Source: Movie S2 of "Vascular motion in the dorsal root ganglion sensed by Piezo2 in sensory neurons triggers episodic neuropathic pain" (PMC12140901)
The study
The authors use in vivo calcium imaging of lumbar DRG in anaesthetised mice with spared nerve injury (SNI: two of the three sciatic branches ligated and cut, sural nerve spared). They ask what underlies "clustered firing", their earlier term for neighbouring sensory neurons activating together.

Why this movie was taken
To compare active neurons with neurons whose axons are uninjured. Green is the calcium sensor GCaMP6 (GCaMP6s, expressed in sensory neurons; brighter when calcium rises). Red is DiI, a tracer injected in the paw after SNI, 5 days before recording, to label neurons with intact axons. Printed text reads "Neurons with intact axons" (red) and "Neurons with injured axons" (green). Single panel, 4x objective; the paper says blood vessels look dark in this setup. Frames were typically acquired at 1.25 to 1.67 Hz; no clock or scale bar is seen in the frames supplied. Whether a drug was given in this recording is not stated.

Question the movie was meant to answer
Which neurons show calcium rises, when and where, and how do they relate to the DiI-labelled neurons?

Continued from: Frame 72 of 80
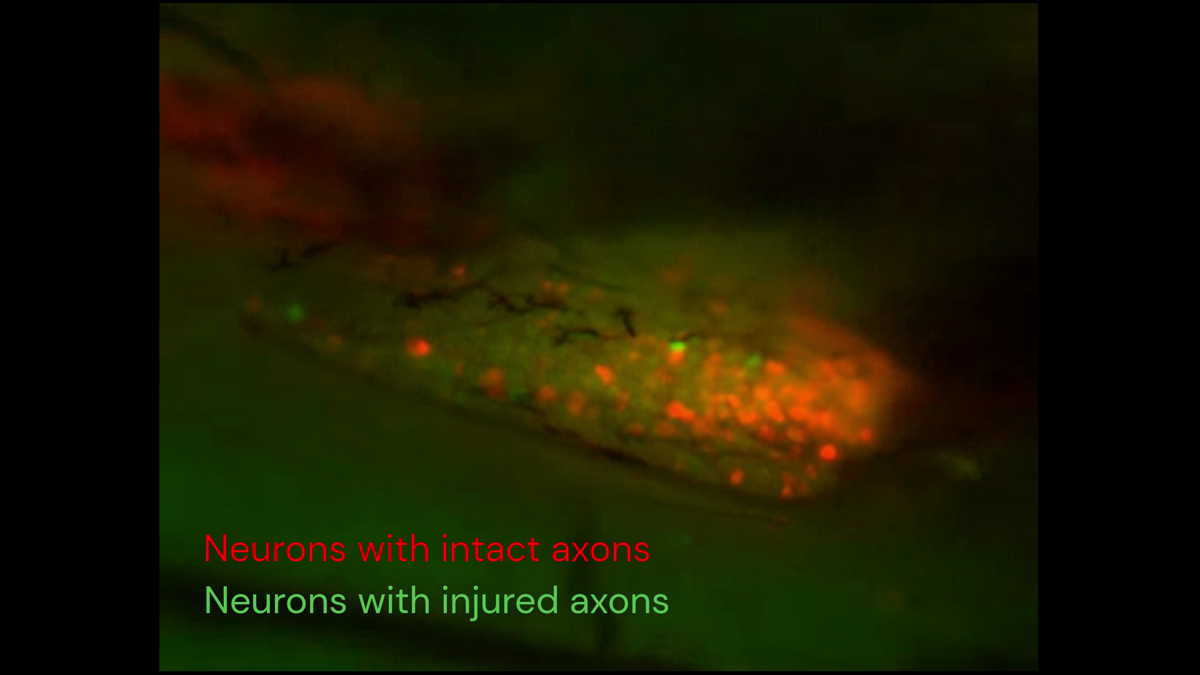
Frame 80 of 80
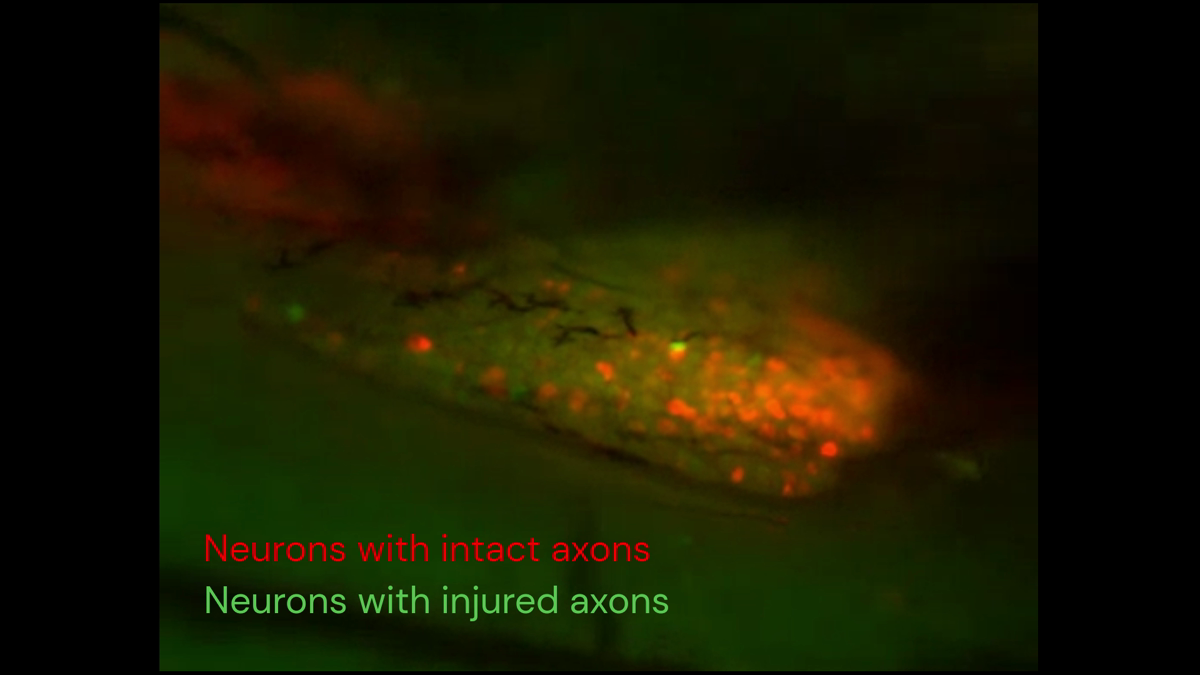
The ganglion ends the recording quiet, with no clear new calcium rise and no second clustered event. The last active site, beside the dense DiI-labelled group, roughly halves again to a faint trace, as expected if its firing has stopped or slowed and calcium is still being cleared. The tapered-end spot stays nearly steady in this interval, probably reflecting baseline GCaMP6s signal more than bursts.

The DiI signal slips back over the bright capped cell and restores their overlap, so whether that bright part belongs to the labelled soma or to a DiI-poor neighbour remains unresolved.

Overall, this movie shows one event in which mostly DiI-poor, probably cut neurons joined and left at different times, with one clearly labelled and at least one weakly labelled participant, while most distinct DiI-labelled somata stayed quiet. Local spread through ATP, norepinephrine or satellite glia could explain the neighbouring recruits, and the tissue slid as they fired, but distant activations leave independent ectopic firing or shared drive possible. Calcium imaging alone cannot identify the trigger.

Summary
DRG somata normally lack synapses with one another, but spikes that invade or arise in a soma raise calcium, which GCaMP6s reports over seconds. The ganglion begins mostly quiet. From frame 3 a DiI-poor neuron becomes active, with a DiI-labelled neighbour following at frames 8 to 9. By frame 21 about a dozen somata form an active patch, nearly all DiI-poor, and a spot near the tapered end has flashed briefly at frames 12 to 14. Through frames 24 to 39, new cells rise while earlier ones fade, separate neurons activate toward the tapered end, and about twenty somata are raised together. Most calcium signals fall from about frame 41; a bright pair beside the dense DiI-labelled group lasts longer, declining from about frame 53 to a third of its peak by frame 71 and a faint trace by frame 80. Many displayed frames repeat the one before, so at the stated acquisition rate the recording probably spans about 32 to 46 seconds. Local ATP, sympathetic norepinephrine (reported to drive clustered firing in this injury model, PMC12642574) or satellite-glial signalling could link neighbours, but none was visible, and independent ectopic bursts or shared drive remain possible.

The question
The movie answers partly. It clearly shows when and where calcium rises: frames 3 to 21 show the patch forming, 24 to 39 its turnover and distant recruits, and 41 to 80 its decline. Active neurons lie among and beside DiI-labelled somata, yet most of the roughly 25 clear responders are DiI-poor and most distinct labelled somata stay quiet. Spared neurons are not excluded: one strongly labelled soma responds early, and one of the brightest later recruits, at frame 26, coincides with a weakly labelled soma. That supports preferential activity of injured neurons. It does not prove it, because DiI misses spared neurons outside the injection site, strong DiI may hide weak GCaMP6s rises, and cells at different depths can overlap. One event also cannot reveal the trigger or whether injured neurons usually dominate.

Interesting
First, participants hand activity over, most clearly at frames 24 to 39, and cells farther from the first active soma tend to start later. A slowly spreading signal acting on unequally excitable cells could explain this. I am confident in the staggering and the outward trend, but not in the mechanism, and the early flash near the tapered end does not fit simple spread. Faster imaging with ATP, norepinephrine and glial calcium sensors, plus purinergic, adrenergic or gap-junction blockers, could test it.

Second, the pair beside the dense DiI-labelled group outlasts the others, through about frame 53. It may fire longer or clear calcium slowly. Its persistence is clear; the cause is uncertain. Simultaneous voltage imaging or electrical recording could separate these possibilities.

Third, the tissue deforms or tilts as the event runs. From frames 3 to 5 until about frame 45, the tissue beyond the vessels slides about two soma widths toward the ganglion's lower margin, the dark vessels about one and a half, mid-ganglion somata about one, and the lower margin less than one; then all nearly stop. This starts as the first calcium rise starts and ends as activity falls. Captions of companion movies describe vessel displacement before clustered firing, so stretch or squeeze from vessels may excite neurons, but here the order cannot be resolved, and a muscle twitch or unrelated drift is possible. The fine vessels soften around frames 17 to 33 and sharpen again from frame 37, so some brightness change could be focal. Volumetric imaging with a calcium-insensitive reference, muscle recording and controlled displacement could test this.

